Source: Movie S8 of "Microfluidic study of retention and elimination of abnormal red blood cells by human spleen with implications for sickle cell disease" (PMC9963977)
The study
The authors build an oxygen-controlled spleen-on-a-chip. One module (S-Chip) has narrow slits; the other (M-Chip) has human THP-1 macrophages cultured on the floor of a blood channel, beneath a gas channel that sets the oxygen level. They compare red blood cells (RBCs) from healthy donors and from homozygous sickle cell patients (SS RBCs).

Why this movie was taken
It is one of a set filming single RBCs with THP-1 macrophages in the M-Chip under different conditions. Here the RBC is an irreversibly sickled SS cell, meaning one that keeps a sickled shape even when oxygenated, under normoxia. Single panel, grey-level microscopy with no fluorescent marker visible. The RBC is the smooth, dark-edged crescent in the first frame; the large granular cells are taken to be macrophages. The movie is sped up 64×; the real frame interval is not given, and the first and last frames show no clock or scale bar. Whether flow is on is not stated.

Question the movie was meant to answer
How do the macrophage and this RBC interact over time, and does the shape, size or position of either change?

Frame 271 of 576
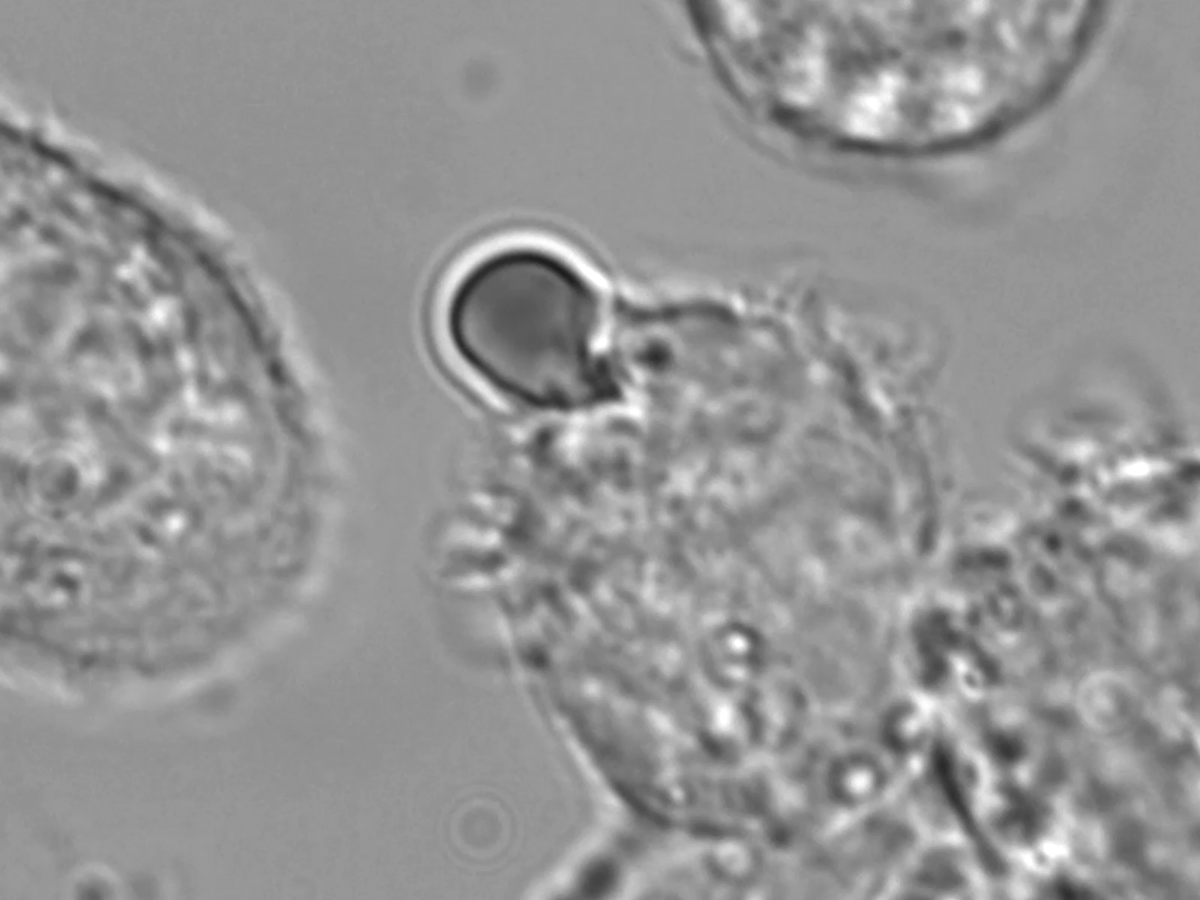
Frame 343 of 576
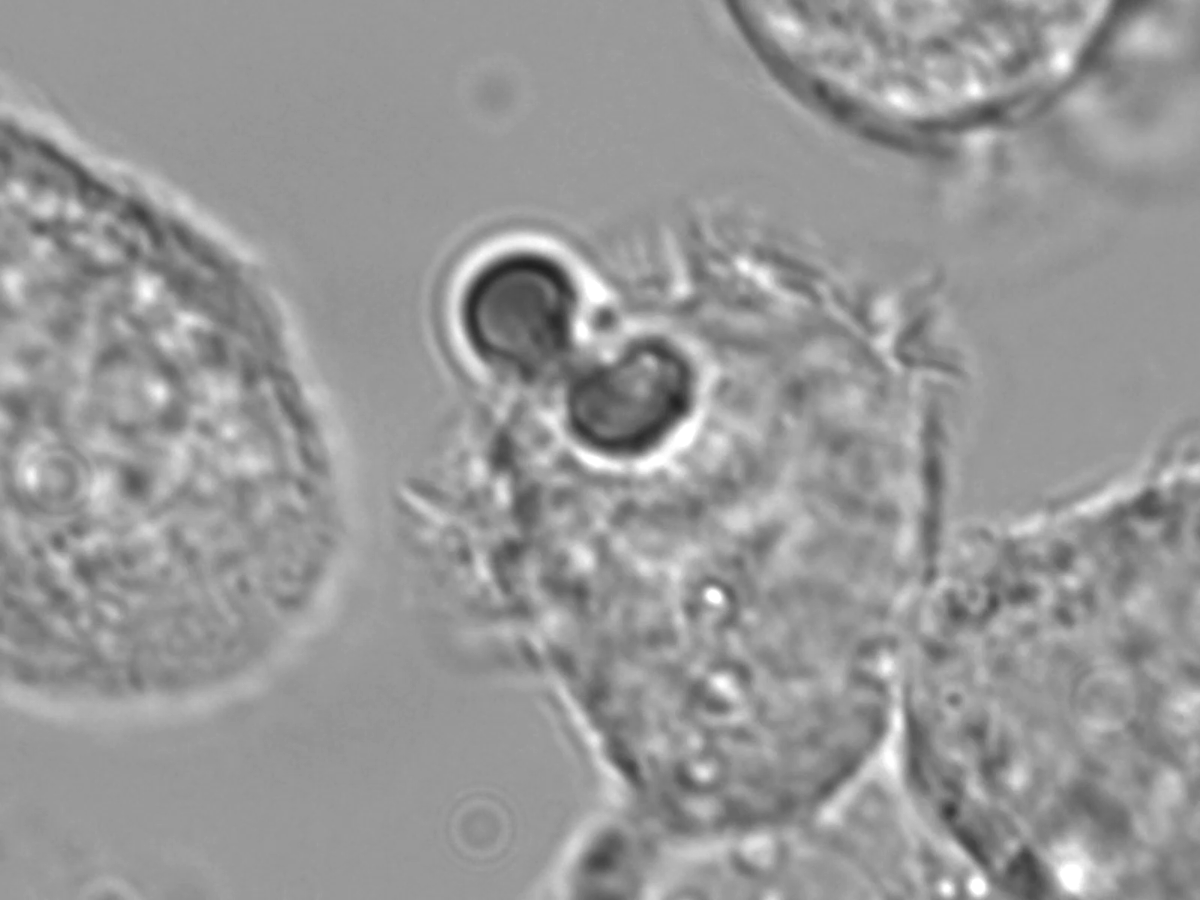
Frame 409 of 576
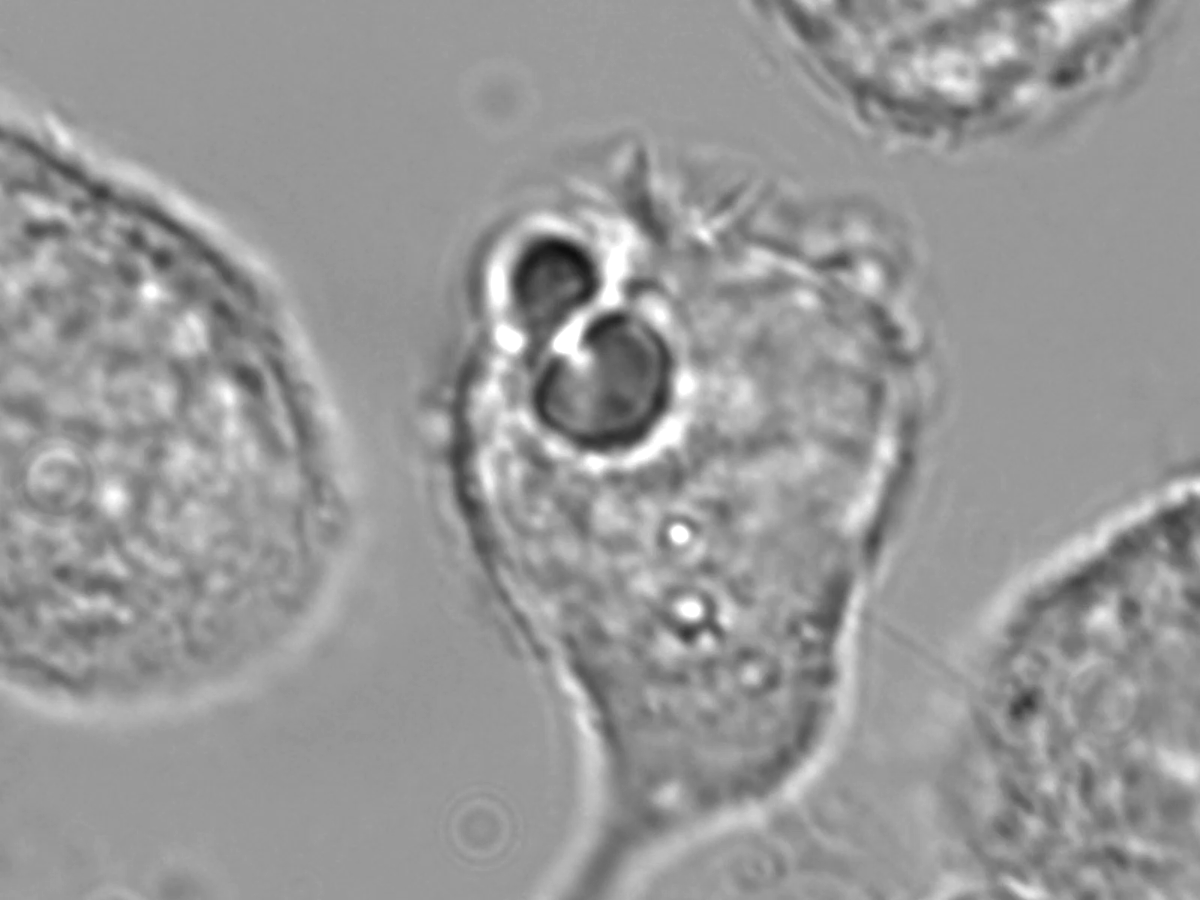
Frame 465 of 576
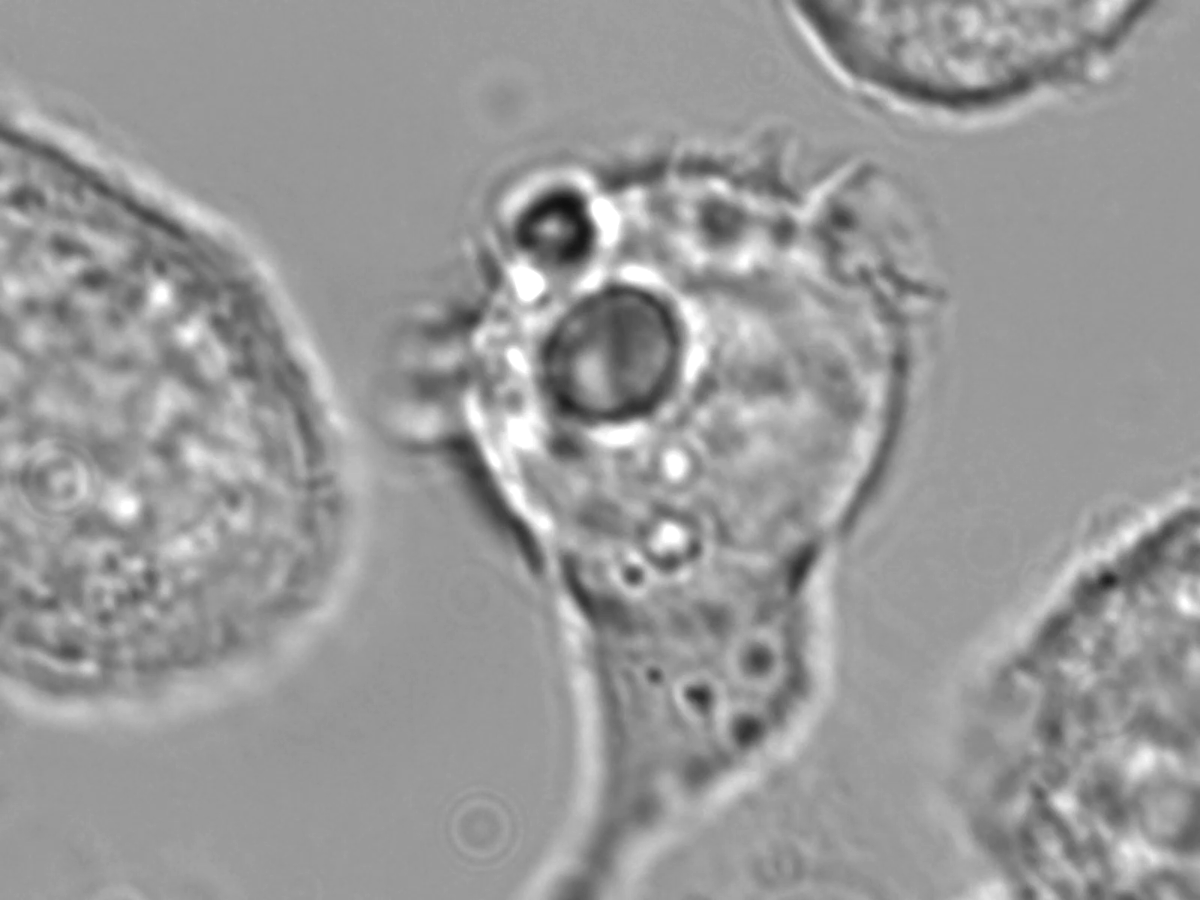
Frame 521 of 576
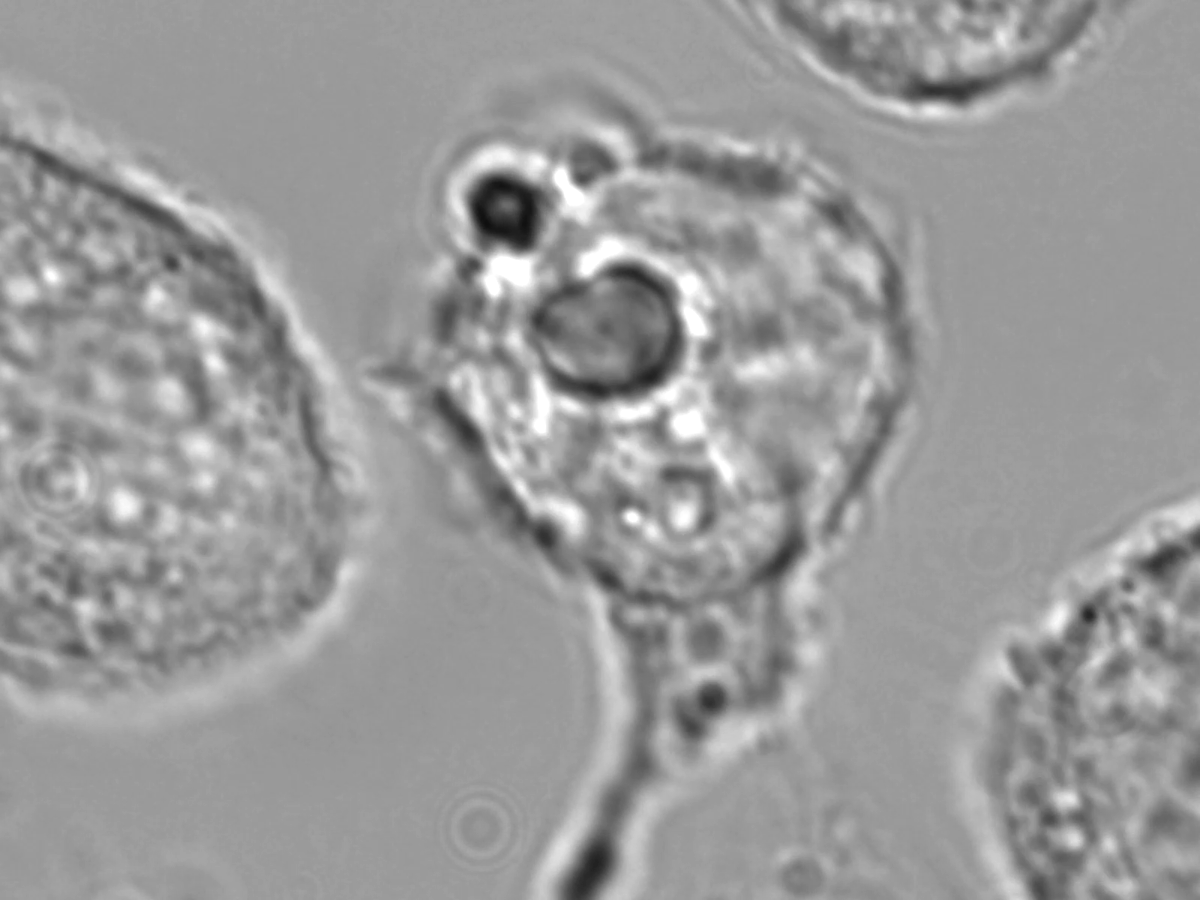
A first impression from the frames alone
The red cell is apparently cut in two, with the larger piece inside and a remnant left at the surface. Seen: two lobes share a neck; by 443 the outer lobe is drawn into a dark beaded strand, and by 460-476 two rounded bodies have a bright spot between them and no visible strand. Each piece stays compact and dark. Known: trogocytosis usually takes a small bite, and whole phagocytosis leaves nothing. Inference: this macrophage may internalise most of an abnormal cell and leave a sealed fragment, which could feed small cells or vesicles into blood if released. A thin or out-of-focus tether is not excluded.

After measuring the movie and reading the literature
Macrophage appears to split a sickled red cell
In one movie of a macrophage eating a sickled red blood cell, the cell is squeezed into a dumbbell whose visible neck fades, leaving a large piece inside and a small dark ball at the edge, but whether the two are truly cut apart was not tested.

First, what could not be tested. This movie has no membrane label, dye exchange, z-stack or outside-accessible marker, so whether the red cell is sealed into two, and whether the small piece is outside, cannot be decided. The claim rests on 1 cell in 1 movie; 0 of 5 other movies opened repeat it.

Seen. The sickled cell first collapses into a rounded dark body at the macrophage surface. From about frame 270 material passes through a narrow opening and an inner lobe grows while the outer shrinks. At 361-443 the two share a dark neck; the outer lobe is drawn into a strand that thins at 449-459 and is no longer visible by 462-465. The outer share of volume falls from 0.58 at frame 300 to 0.16 at 409 and then stays at 0.11-0.16. A connectivity measure finds a dark bridge at 430-454 and loses it at 460-472. Afterwards the bodies change bearing by about 40 degrees and spacing by over 40 px.

Measured against it. Connectivity dips below background again near 475-478 and was above it at 412-420 while a neck was visible. The volume plateau began before the break, and the volume sum itself varies between 2.3 and 2.8 million from 361 on. Macrophage rotation was not subtracted. Both bodies show corners at 512-525. The same cell looked cut at 188-230 and was whole by 264. The only frame jump is a refocus at 562.

Inferred. A closing phagocytic cup pinching the target in two is the best reading, at about 65%; a hidden tether is the main rival. The cause was not imaged. Release into blood is not supported. The small body looks uncovered until about 558, then its halo weakens and texture appears outside it, but similar halo values occurred at 427 and 465, so later uptake is only about even.

Other movies. S7 and S10 go through two lobes to one internal body; S9 ends with an outer sphere and no visible split; S12 stays single; S14 is uninformative.

Source and literature. Fig. 4B already prints joined bodies at 14'00" and two at 16'00" under a caption of complete engulfment; the passages read mention no severing. THP-1 cells taking part of a red cell and macrophages squeezing soft targets into dumbbells are known. What is left as new is one live example with a large piece inside and a small one at the rim.

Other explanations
1. A thin, pale or out-of-focus tether persists, so it is one dumbbell (about 30%). For: single focal plane, connectivity dip near 475-478, corners at 512-525, earlier false cut that rejoined. Against: no visible strand from 462, spacing changes without matching volume exchange.
2. Both bodies are already inside, as the paper's 'complete engulfment' says (about 25%; compatible with scission). For: the authors' endpoint at 16'00"; a very thin covering membrane would not be seen. Against: at 530-558 the small body protrudes with the halo and ring of an uncovered lobe.
3. The small body is an unrelated vesicle or debris: rejected, it is continuous with the outer lobe.
4. Splice, duplicate or jump in focus makes the break: not supported at 440-530; the only spike is at 562. Slow focus drift is not excluded.
5. The remnant is left for good and could be released to blood (about 15%): no release is seen in this movie, and nothing here tests it under flow.

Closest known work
Nearest: PMC1552078 (opened by search terms): THP-1 monocytes extract parasites from infected human red cells (14.0% against 5.3% engulfing whole cells), and the cells left behind are proposed to become spherocytes. Same: THP-1, human red cells, part taken and part left. Differs: malaria, fixed smears and flow cytometry, no live view.
PMC8585483 (opened by search terms): macrophages constrict soft targets into dumbbells with a myosin-II ring; partial-eating attempts about 14% for 1.4 kPa particles; red cells squeezed into multilobed shapes between two macrophages are cited. Differs: the gel beads could not be severed.
PMC12873970 (opened by search terms): model of biting versus engulfing soft targets; fission not allowed.
PMC12716991 (opened by search terms; abstract): low target tension favours trogocytosis; red-cell terms hit only its references.
PMC3022012, PMC10752522: not opened.
Left as new: one live example in which most of a sickled red cell appears to be taken in and a small piece stays at the rim.

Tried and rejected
A straight-line brightness profile between the bodies is dominated by halos (it reaches 250 with the neck present), so I used the least-bright connecting path; that is also noisy, above background at 412-420 with a neck and below it near 475-478 without a visible one. The contour fit misplaces the small body's centre near the halo, so motion came from dark-blob tracking. The halo test for inside or outside is confounded by refocus at 562 and gave similar low values at 427 and 465. A second clear scission was sought and not found in S7, S9, S10, S12, S14. Search 35 returned only CD47 therapy papers. Not run: subtraction of macrophage rotation; no calls remain.

